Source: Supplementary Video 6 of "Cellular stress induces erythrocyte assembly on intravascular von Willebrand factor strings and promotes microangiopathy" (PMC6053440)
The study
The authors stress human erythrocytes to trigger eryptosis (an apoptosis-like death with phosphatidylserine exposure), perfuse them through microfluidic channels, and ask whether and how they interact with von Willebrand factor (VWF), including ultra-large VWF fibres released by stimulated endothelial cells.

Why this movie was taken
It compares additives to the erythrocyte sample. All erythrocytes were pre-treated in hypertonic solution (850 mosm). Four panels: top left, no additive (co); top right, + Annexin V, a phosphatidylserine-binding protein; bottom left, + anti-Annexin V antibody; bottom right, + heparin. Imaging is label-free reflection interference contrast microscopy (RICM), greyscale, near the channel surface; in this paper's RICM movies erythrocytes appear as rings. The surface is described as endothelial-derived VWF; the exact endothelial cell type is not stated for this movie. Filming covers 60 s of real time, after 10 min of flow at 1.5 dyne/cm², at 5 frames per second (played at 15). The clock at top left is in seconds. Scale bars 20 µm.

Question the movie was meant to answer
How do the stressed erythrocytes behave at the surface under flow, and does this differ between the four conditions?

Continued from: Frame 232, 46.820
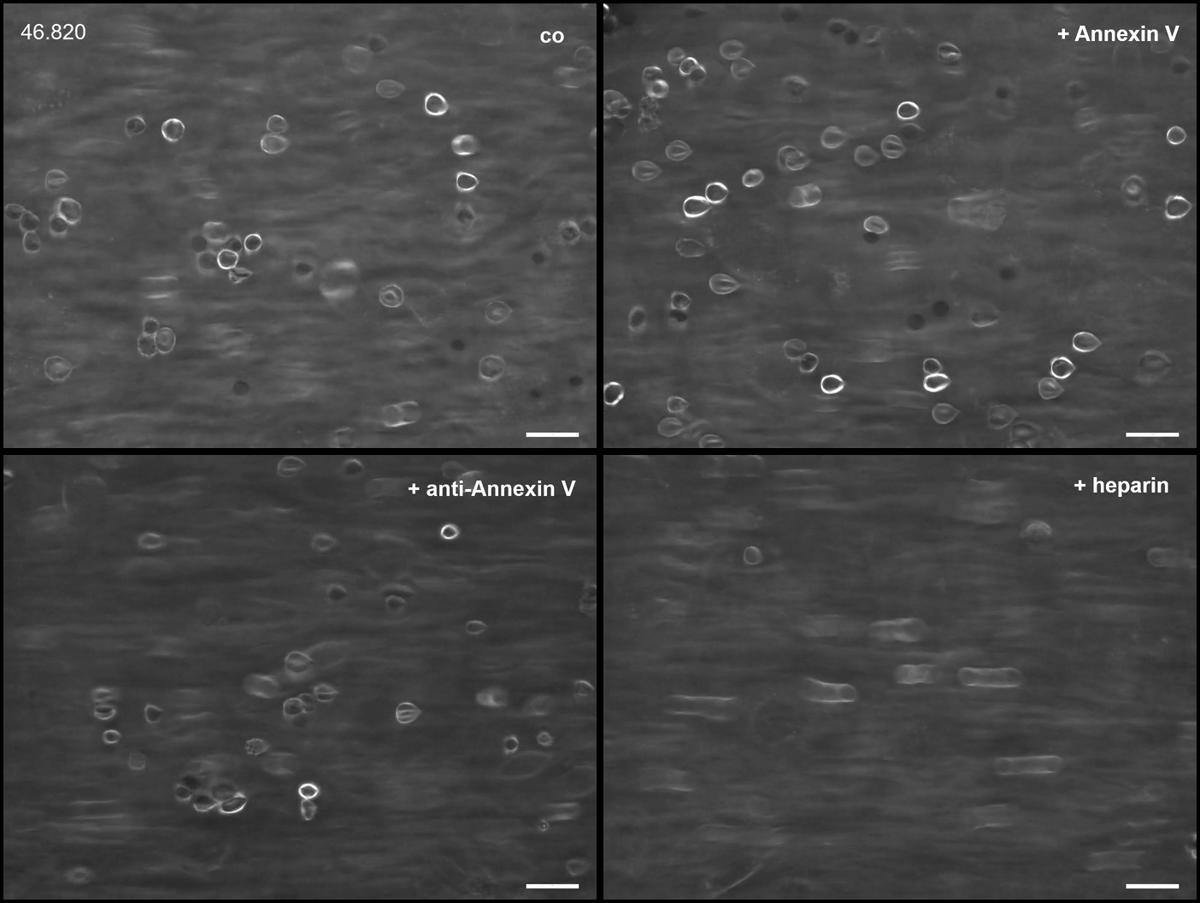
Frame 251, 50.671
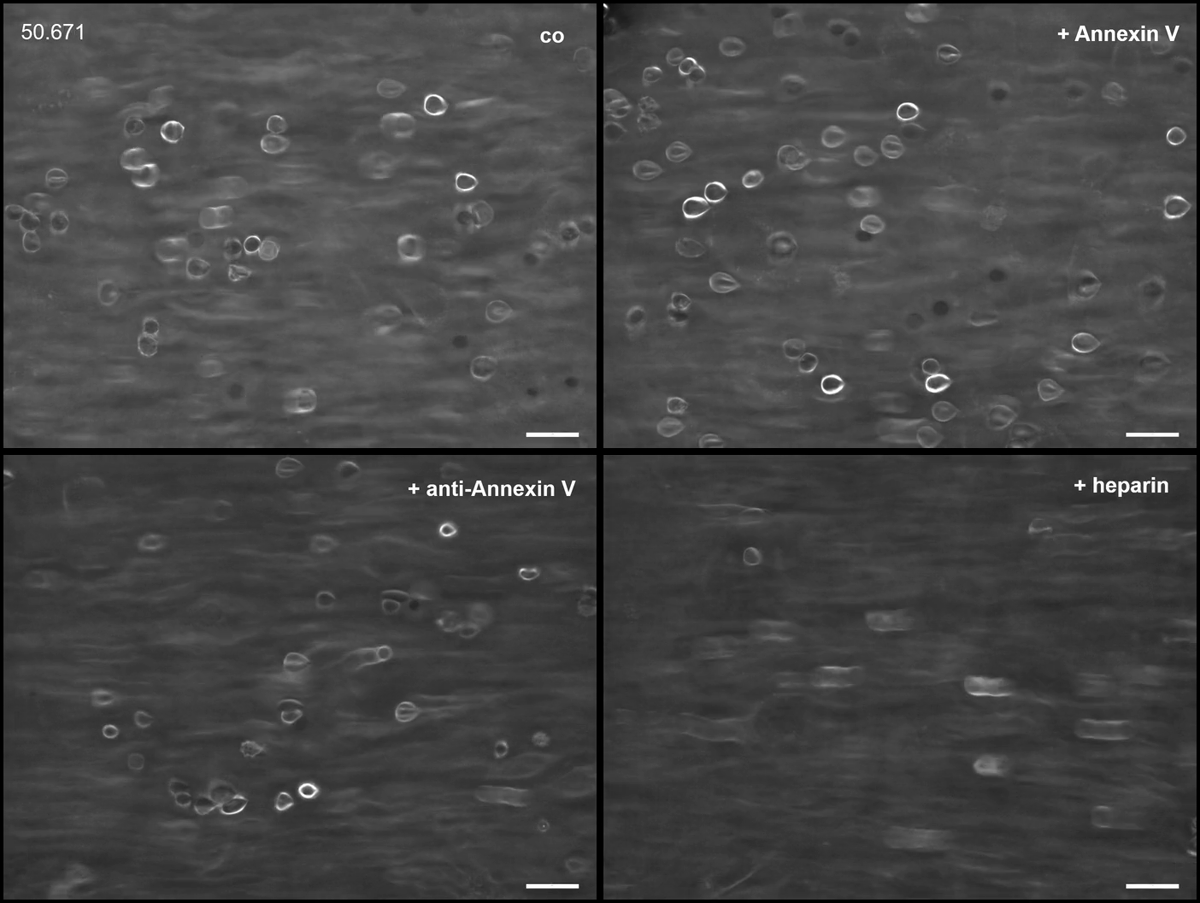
Slowly slipping cells are now letting go, while neighbours on the same surface hold. In the control, a bright erythrocyte in the central cluster, probably the one that earlier crept past its neighbour, drifts about 8 µm downstream over 3 s and has left that spot by the last frame. Joining the cluster was therefore probably not firm arrest. In the Annexin V panel even a core cell fails: a bright teardrop held since the start lets go at about 48.9 s, while two cells beside it stay. It rolls or slides about 40 µm in 1.2 s, near 35 µm/s, so brief bonds probably still brake it. It then lodges against another held pair from about 50.1 s, and is gone by the end, the pair unmoved.

With heparin, a pointed cell holds from about 46.8 to 48.0 s at one of the recurrent spots and is gone by 48.6 s; another sharp cell stops there by 50.1 s. Repeated capture at one place makes a surviving patch of accessible VWF more likely than chance. The long-held ring persists, and heparin still shows the sparsest adhesion.

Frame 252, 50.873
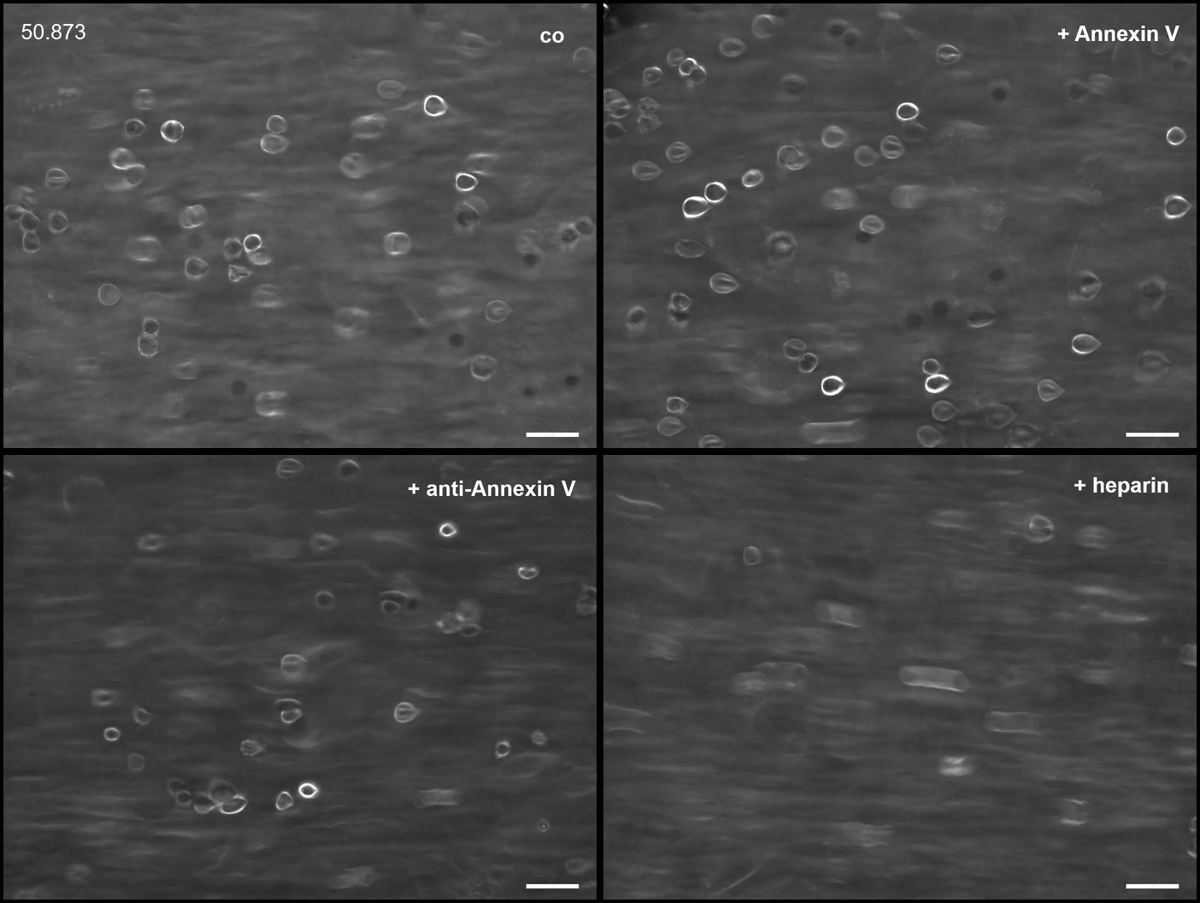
Single contact and release events are resolved within this 0.2 s step. With heparin, the erythrocyte that stopped at the recurrent spot before this interval keeps its upstream point fixed and shows only a partial outline with a streak on its upstream side. In the next view a larger complete ring surrounds it, so a second cell was probably caught over the first, although the held cell tilting could look similar. With the antibody, a small ring with a smear on its downstream side is gone in the next view, probably a cell letting go during the exposure; it may have been only pausing.

Passing cells may also feel the surface. In the control, several advance about 9–11 µm (roughly 50 µm/s) and one or two only about 5 µm, whereas with heparin most move 13–34 µm (65–170 µm/s). Frequent brief bonds could brake control cells, with heparin reducing them, although height above the wall also changes speed. Firmly held cells, including many with Annexin V and heparin's long-held ring, do not visibly move.

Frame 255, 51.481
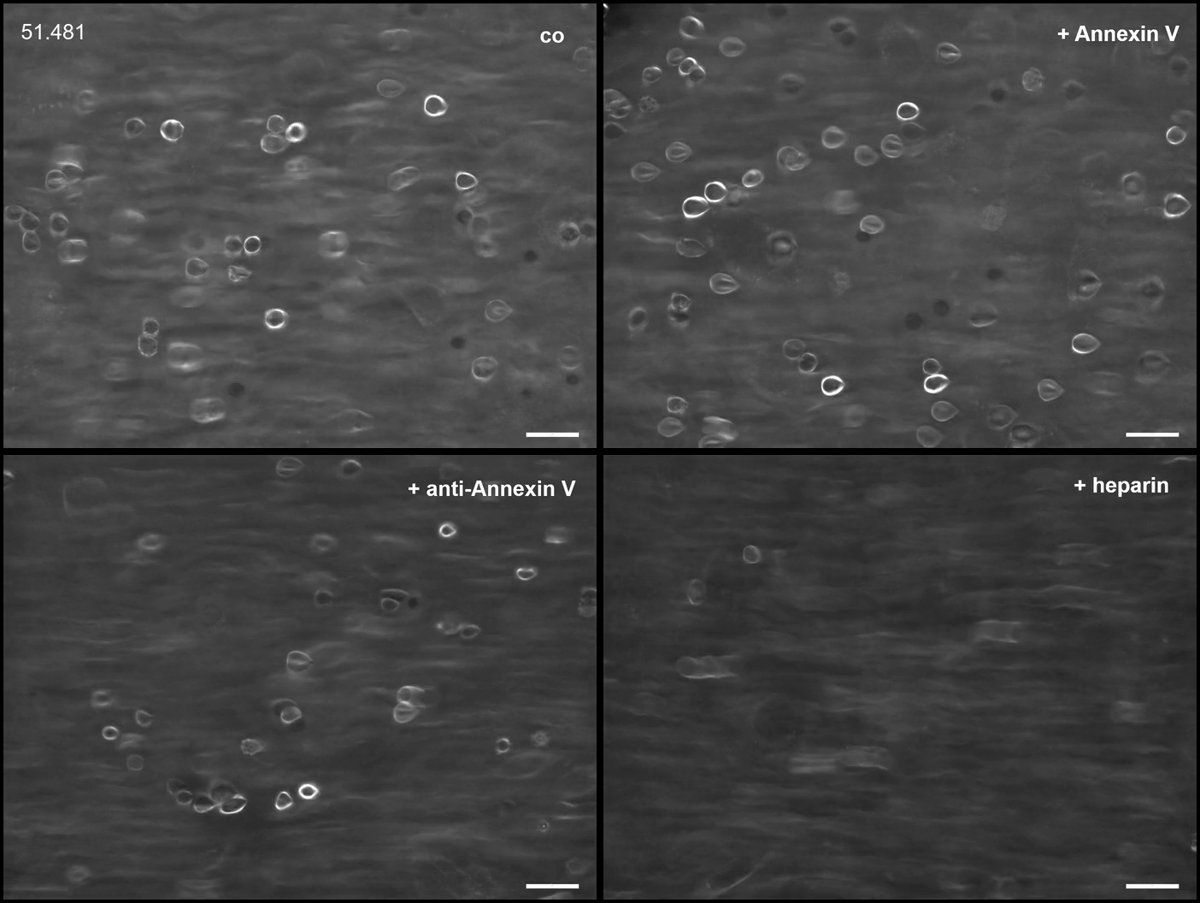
Rolling erythrocytes are being braked toward arrest in the control, probably as successive bonds form faster than they break. One slows from about 65 to 45 to 35 µm/s and sharpens into a bright ring, still moving. Another falls from about 60 to 20 µm/s as it reaches a held pair, so contact with those cells may also slow it. This strengthens the idea that passing cells feel the surface.

With heparin, the held cell at the recurrent spot and the outline around it stay through 51.08 s but are gone by 51.28 s. At that moment the passing cells' streaks tilt about 9° from their usual direction, then realign, so a brief flow disturbance probably helped dislodge them together. Another cell holds for two views and is gone by the end. The long-held ring survives, and another cell is sharp near it at the end, perhaps only pausing.

Annexin V's core stays put. With antibody, an erythrocyte newly appears against a held teardrop.

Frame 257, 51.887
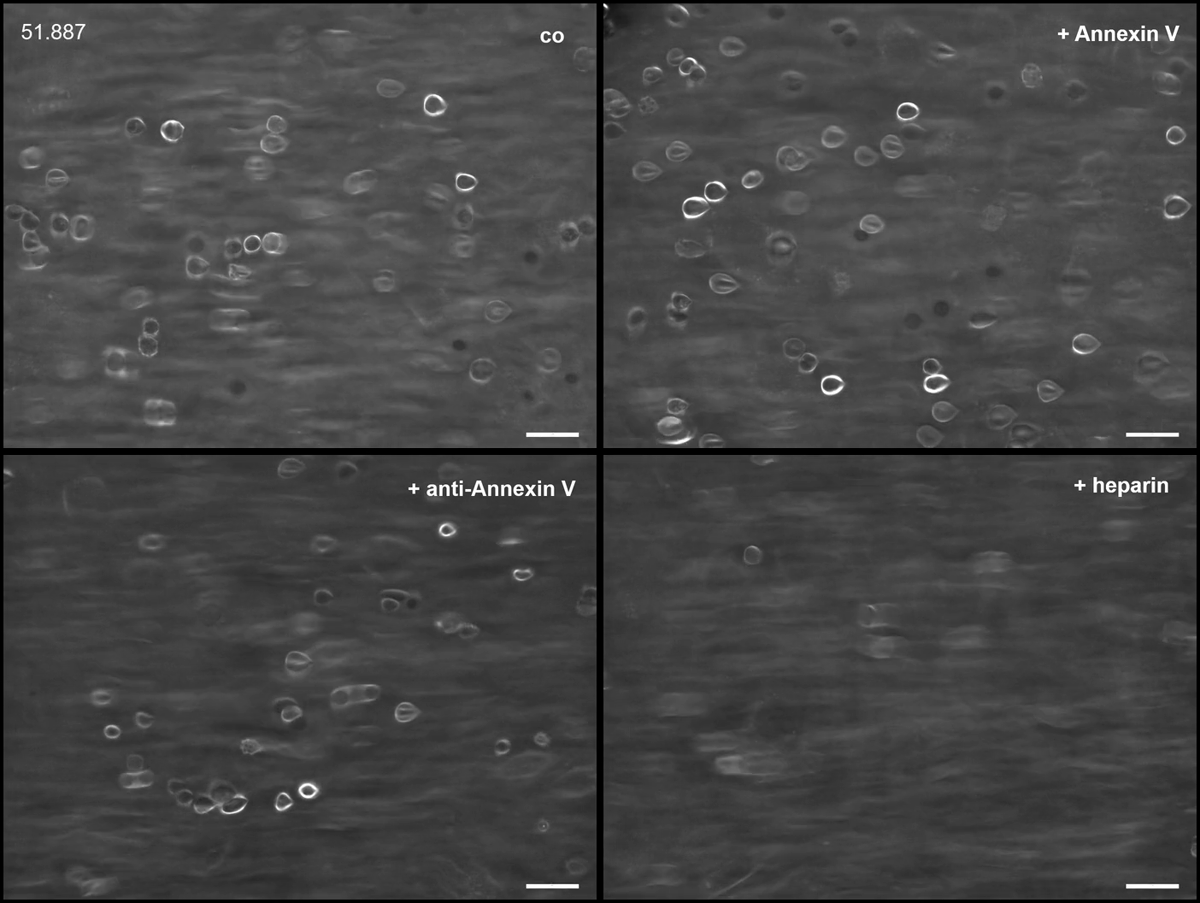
Braking does not commit these erythrocytes to arrest: several slowed cells are already speeding up again, probably as their few bonds break faster than new ones form. In the control, the bright cell I described as braking toward arrest covers about 6 µm, then about 12 µm and smears, going from roughly 30 to 60 µm/s. The one that reached the held pair has also left it. With antibody, the cell beside the held teardrop departs at roughly 35, then 65 µm/s, so it was passing. Meanwhile, a control cell sharpens on reaching another held pair.

With Annexin V, a teardrop keeps its place through 51.684 s, then appears smeared about 5 µm downstream, a release caught during the exposure.

With heparin, the cell near the long-held ring is gone by 51.684 s, as streaks tilt again. The ring stays put, suggesting recurrent disturbed flow rather than stage movement, which may contribute to losses there. Two passing cells keep about 80 µm/s, with little sign of braking.

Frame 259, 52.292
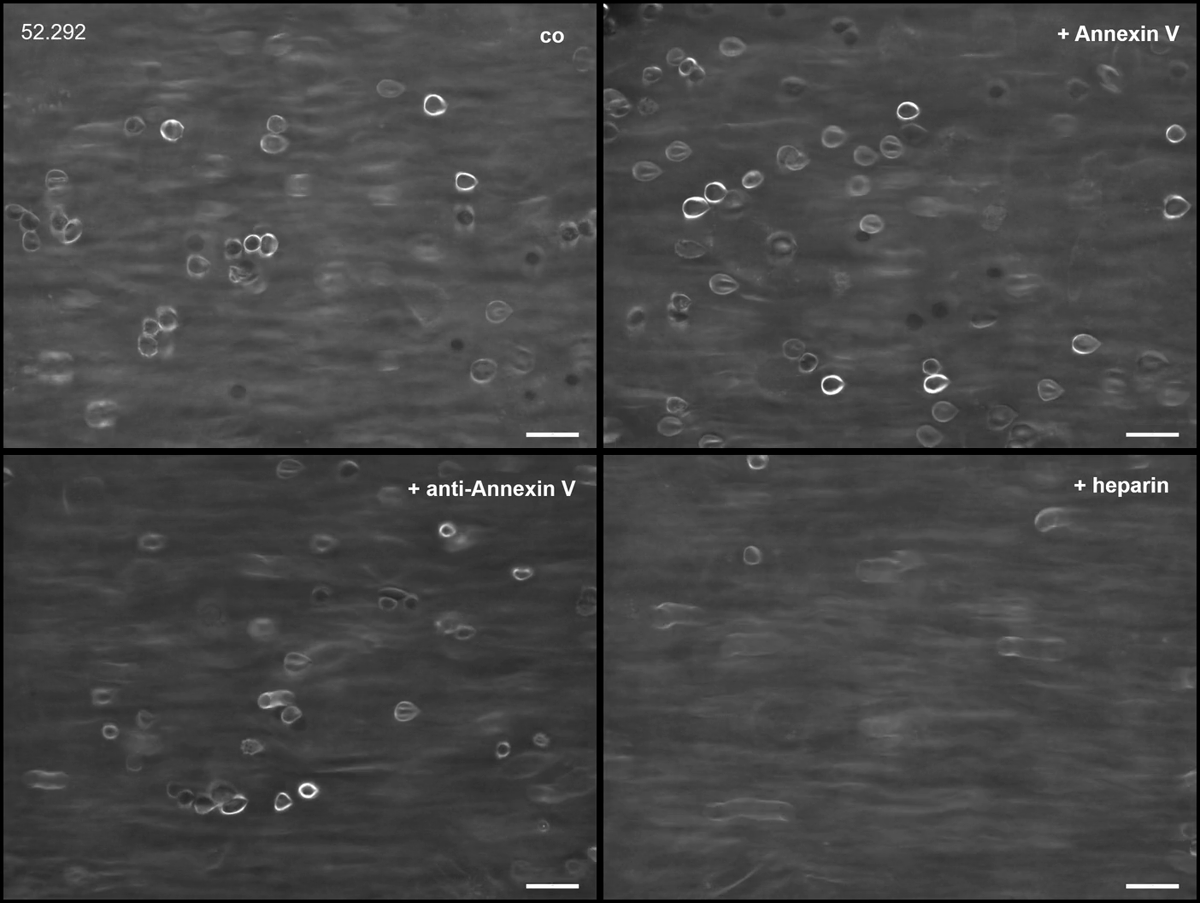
Held erythrocytes can act as local stopping points, probably by obstructing new arrivals or marking patches rich in VWF. In the control, the cell that had just reached a held pair presses about 2 µm closer, brightens and stays for the last 0.2 s. Another comes in at about 60 µm/s and sharpens on reaching a second pair, and a third slows to about 10 µm/s against a neighbour.

Proximity alone is not enough. The antibody-panel cell that left its teardrop passes another held cell at about 75 µm/s, and an Annexin V passer crosses a held cell without dislodging it. Both may have travelled too high to bond.

With heparin, two neighbouring passers now move at roughly 110–200 µm/s while streaks tilt at 52.089 s, then largely realign. Unsteady flow therefore probably contributes to the high speeds I linked to reduced binding. Even so, the long-held ring stays, and a new cell at the panel edge is nearly still across the last two views.

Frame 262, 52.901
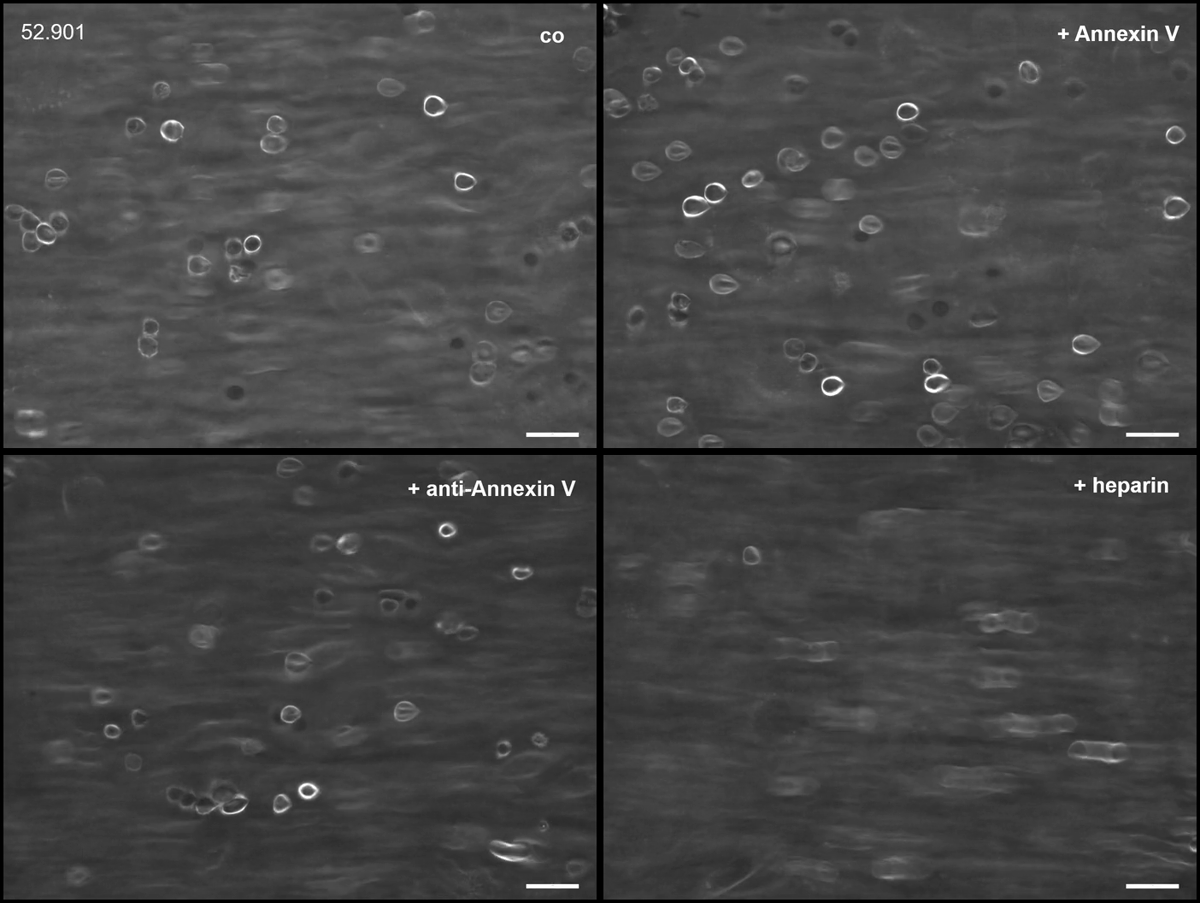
Contact with held neighbours often gives only a pause, so my idea of local stopping points needs tempering. In the control, the newcomers sharpened against two held pairs are both gone within 0.2 s, while the pairs stay; too few bonds probably formed before drag pulled them free. What looks like one other cell slides about 10 µm into a held group in shrinking steps and is almost still at the end, as if its bonds accumulated.

With antibody, what is probably the cell that sped past a held neighbour at about 75 µm/s brakes within 0.4 s to a bright ring that moves only about 2 µm. It then dims, with a streak on its downstream side, and is gone, so it probably bonded briefly after all and let go during that exposure. Another slows from about 55 to 45 µm/s and sharpens beside a held cell. An Annexin V cell sharpens similarly, so braking persists there.

With heparin, the still cell at the panel edge is gone by 52.698 s, again with a slight streak tilt. A passer crosses at roughly 120–150 µm/s without slowing, and the long-held ring remains.

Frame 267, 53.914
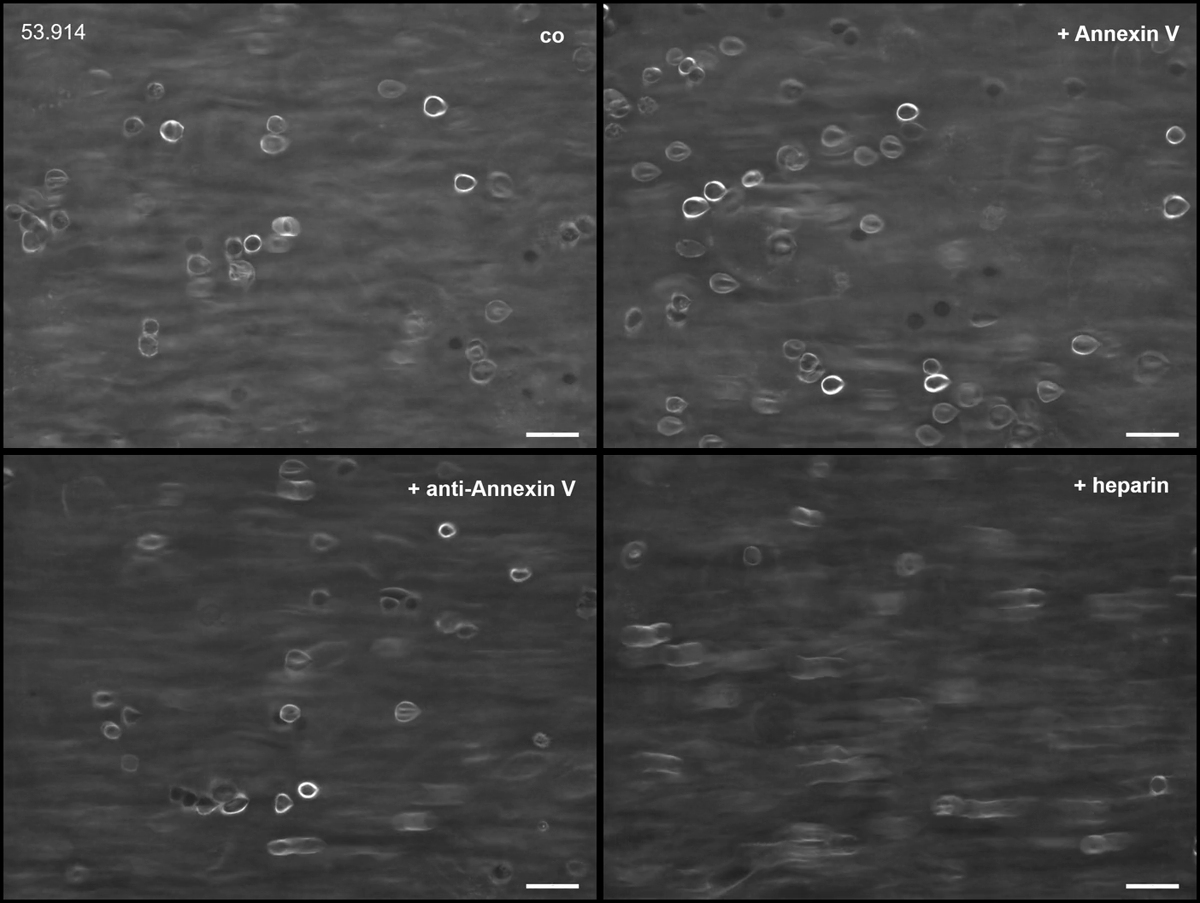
Heparin-treated erythrocytes still fail to stick readily even when they travel more slowly near the wall. At 53.509 s the streaks tilt across the whole heparin panel, the strongest flow disturbance so far, yet the long-held ring stays put. Afterwards more cells look sharp, and several I can follow move at only about 50–100 µm/s, within the control's range, without clearly stopping. High speed alone therefore cannot explain the sparse adhesion, which still fits fewer available VWF sites. One new ring at the end cannot yet be judged.

In the control, an erythrocyte slows from about 75 to 50 and then 20 µm/s beside the central held cells and brightens, probably as bonds accumulate. Braking also survives Annexin V: one cell slows from about 45 to 25 µm/s against a teardrop, but has left by 53.712 s. With antibody, two neighbouring cells pause, then appear to leave one after the other, and a small held ring is gone. The firm cores persist.

